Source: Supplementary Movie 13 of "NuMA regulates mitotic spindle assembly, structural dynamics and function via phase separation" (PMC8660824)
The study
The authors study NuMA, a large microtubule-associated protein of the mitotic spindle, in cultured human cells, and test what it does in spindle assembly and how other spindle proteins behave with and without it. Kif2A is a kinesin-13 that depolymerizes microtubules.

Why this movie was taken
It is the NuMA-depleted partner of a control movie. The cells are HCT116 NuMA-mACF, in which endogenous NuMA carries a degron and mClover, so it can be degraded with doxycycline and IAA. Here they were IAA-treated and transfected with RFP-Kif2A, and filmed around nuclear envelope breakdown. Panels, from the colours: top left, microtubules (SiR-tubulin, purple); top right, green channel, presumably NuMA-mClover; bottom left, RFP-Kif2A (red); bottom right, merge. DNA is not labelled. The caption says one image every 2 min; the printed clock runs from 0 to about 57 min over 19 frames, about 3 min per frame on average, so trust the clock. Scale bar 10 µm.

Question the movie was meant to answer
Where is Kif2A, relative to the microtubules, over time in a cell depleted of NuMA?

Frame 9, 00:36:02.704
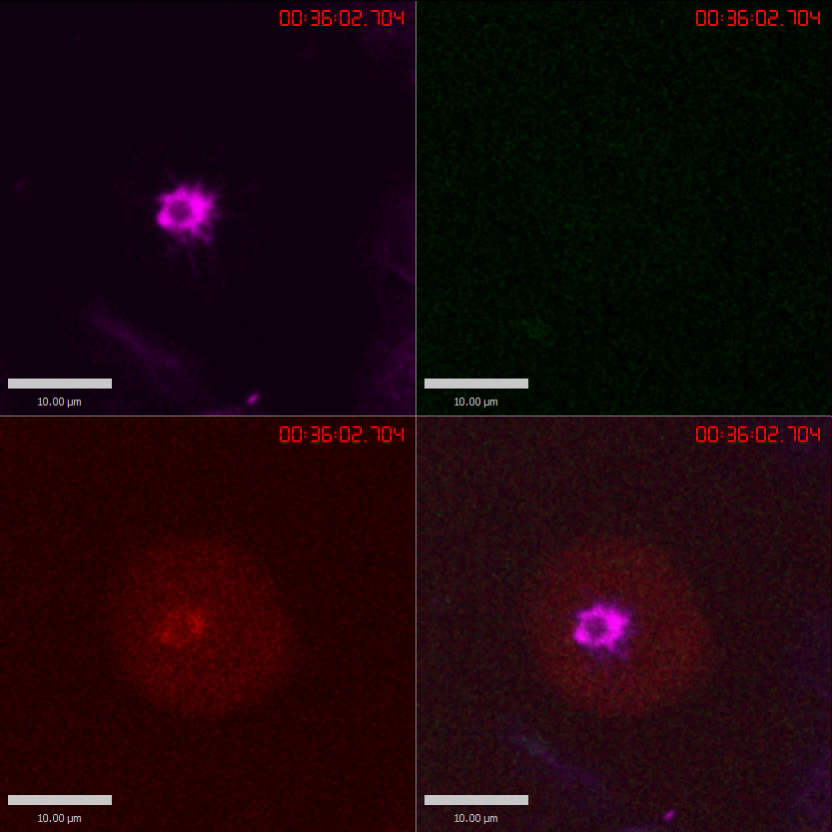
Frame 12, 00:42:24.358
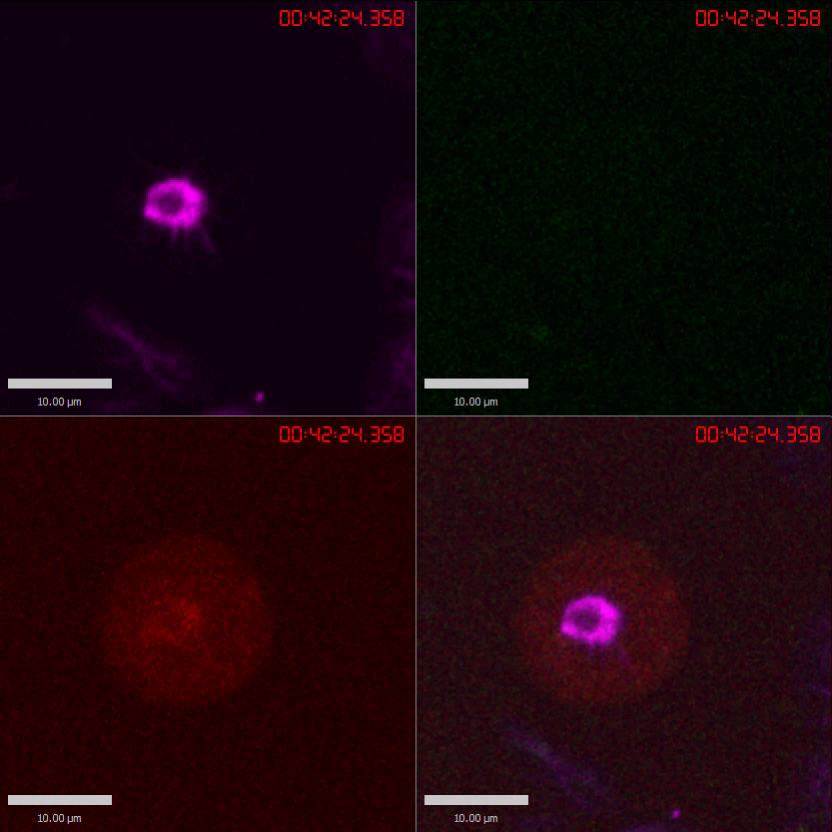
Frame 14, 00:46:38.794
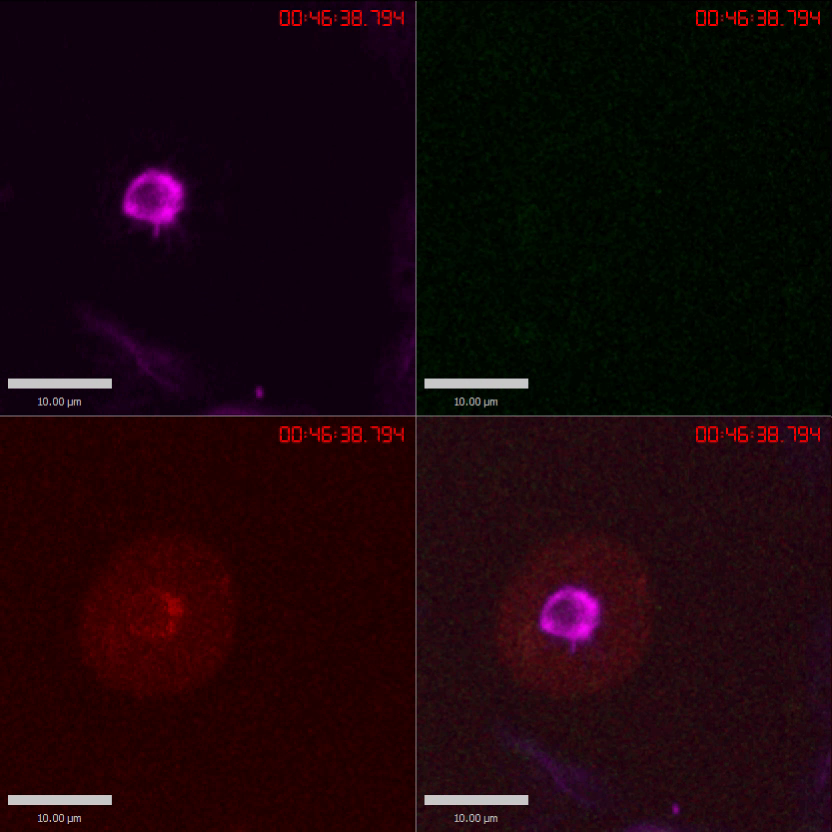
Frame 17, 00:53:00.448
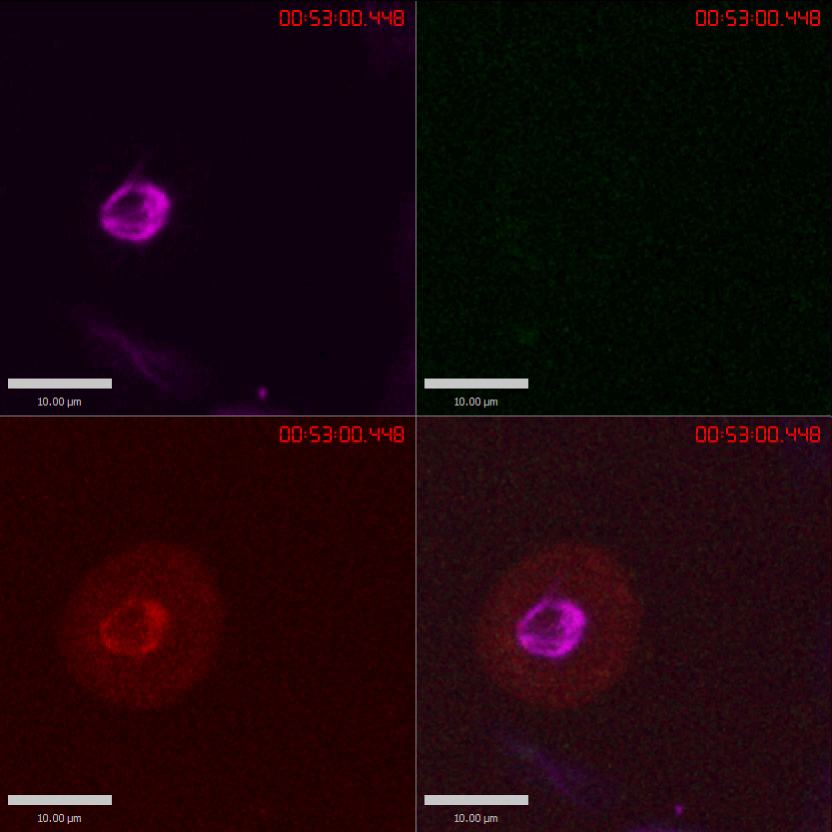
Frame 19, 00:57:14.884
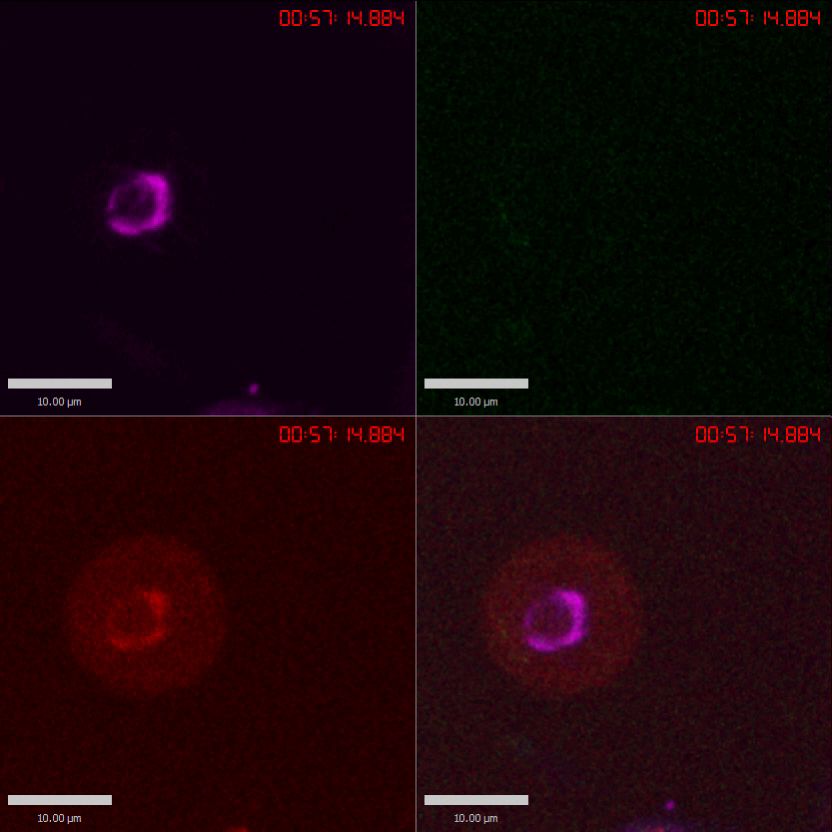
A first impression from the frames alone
The array changes from a radial rosette to a cage of curved, wall-parallel bundles while its core opens. Seen: at 29-38 min short bundles point outward from the array. From about 42 min the outer edge smooths, and by 46-55 min curved strands run along the wall of a larger oval with a dim core. Established: without pole focusing, minus ends splay, but a smooth hollow cage is not the usual splayed bipolar spindle. Inference: the radial bundles may be captured and slid into antiparallel overlap between unfocused sites, so the ring is a bowed, pole-less bipolar intermediate and not a static monopolar ring. It could also be a shell of microtubules around chromosomes. The notes describe the ring but treat it mostly as one persistent state; the change in fibre orientation suggests two successive architectures.

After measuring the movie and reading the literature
Starry microtubule cluster becomes smooth, hollow young spindle
In the one filmed cell lacking NuMA, a spiky ball of microtubules opens and smooths into a hollow oval; one other cell of the paper, carrying mutant NuMA, passes through a similar oval with two visible poles before becoming an ordinary spindle, so this is probably a slow, poorly focused young spindle, though no test of its poles or fibre direction was possible.

What cannot be settled comes first: there is one NuMA-degraded cell, with no DNA, pole marker, z-stack or growth-direction data, so fibre polarity and antiparallel overlap are untested.

The change itself is real in that cell (1 of 1). A spiky microtubule star turns over about half an hour into a smooth hollow oval. The middle dims from 0.98 to about 0.4-0.6 of the wall, spike area falls from 1.7 to 0.24 square micrometres, and the outline becomes nearly convex while in-plane tubulin stays roughly constant. The first reader's order needs correction: the middle opens first, between 29 and 36 min, across a gap in the record; smoothing follows gradually, with a small rebound of spikes. These are overlapping changes, not two clean states. Curved strands along the wall are visible at 53-55 min, but I could not measure their direction apart from the shape of the ring.

What is it? The cell enters mitosis with two neighbouring foci of tubulin and Kif2A. In normal HeLa cells, centrosomes on one side of the nucleus are known to give an early spindle of bent, interdigitating microtubules with chromosomes outside (PMC5832872). One cell in the paper's Movie 11, with S1969A mutant NuMA and labelled chromosomes, goes from star to smooth hollow oval (core/wall 0.50) with two NuMA poles in opposite sides of the wall, and is bipolar by 56 min. So a like sequence can occur with mutant NuMA on the poles. Against a simple equation, that oval is larger, the cell line differs, the mutant itself delays mitosis, and the one normal control shows no lasting open core.

Fig. 6d, apparently the same cell, ends in a two-sided array with opposed Kif2A arcs. I therefore favour, at about 60%, a slow, bowed, poorly focused nascent spindle. That partly supports the reader's bipolar intermediate; capture, sliding and the absence of poles remain inference. An end-on or turning wide-poled spindle is the main rival. A hollow monopole is possible for frames 9-12, where Kif2A's outer edge lies 0.16-0.26 um inside that of tubulin, a shift that vanishes by frame 15; but peak positions do not differ clearly, and loss of spikes would do the same.

NuMA loss was known to leave immature spindles (PMC2686716). The paper shows the shape without describing it in the passages read. What is left is a modest one-cell time course.

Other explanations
1. Bipolar spindle with wide, unfocused poles seen end-on, or turning between frames 8-9 (about 22%). FOR: single view; abrupt core opening in a 6.4 min gap; NuMA-depleted spindles of this line are wide (Supp. Fig. 1f-g); the array drifts. AGAINST: strands lie in the plane at frames 17-18; the open core lasts 20 min. Not tested: no z-stack.
2. Hollow monopole with minus ends on an inner ring, for the late state (about 13%). FOR: frames 9-12 have outward spikes and Kif2A slightly inside the tubulin edge, so the early state may well be this. AGAINST for the late state: spikes nearly vanish, edge offset goes to zero.
3. Microtubule shell around chromosomes, the reader's second option (about 3%). AGAINST, by analogy only: in Movie 11 most chromosomes lie outside the oval; no DNA label here.
4. Display or focus artefact (about 2%): no saturation, smooth change over frames 9-18.
RFP-Kif2A overexpression and SiR-tubulin may modify the array in any reading; there is no untransfected degraded cell.

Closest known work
Nearest: PMC5832872 (opened by search terms): with centrosomes on one side of the nucleus at NEBD, microtubules bend and interdigitate into a nascent spindle, chromosomes attach to its surface, then equatorial ring and metaphase plate. Same: starting geometry, bowed early spindle. Differs: NuMA present, poles and chromosomes labelled, minutes not tens of minutes. 
PMC2686716 (opened): NuMA siRNA in HeLa gives prolonged prometaphase and often 'immature' spindles resembling early prometaphase, sometimes unfocused. Differs: fixed cells, no ring sequence. 
PMC5706958 (opened by search terms): NuMA knockout gives elongated, disorganized spindles with detached centrosomes; no hollow early stage in the passages read. 
PMC10348741 (abstract opening only): unfocused k-fibre spindles after dynein inhibition. 
Left as new: a time course, in one NuMA-degraded cell, of core opening before outline smoothing and of a hollow stage of at least 21 min.

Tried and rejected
Structure-tensor tangential score at the rim: not evidence of fibre direction, since a smooth edge alone gives it; the inner-band score also fell. First Kif2A/tubulin peak comparison: noisy per angle, frame 13 unreliable; replaced by outer half-maximum with sector bootstrap after a failed script. Segmentation of frame 19 breaks because the ring is open; in Movie 11 frames 7-10 it catches only part of the spindle, so those numbers are not used. A check measured the control only; no synthetic test was run. The idea that the sequence requires NuMA loss was narrowed after Movie 11: not required in 1 mutant-NuMA cell, but not seen in the 1 normal control. Searches returned no two-stage rosette-to-cage report in NuMA-depleted cells; seven word searches of titles and abstracts cannot exclude one.

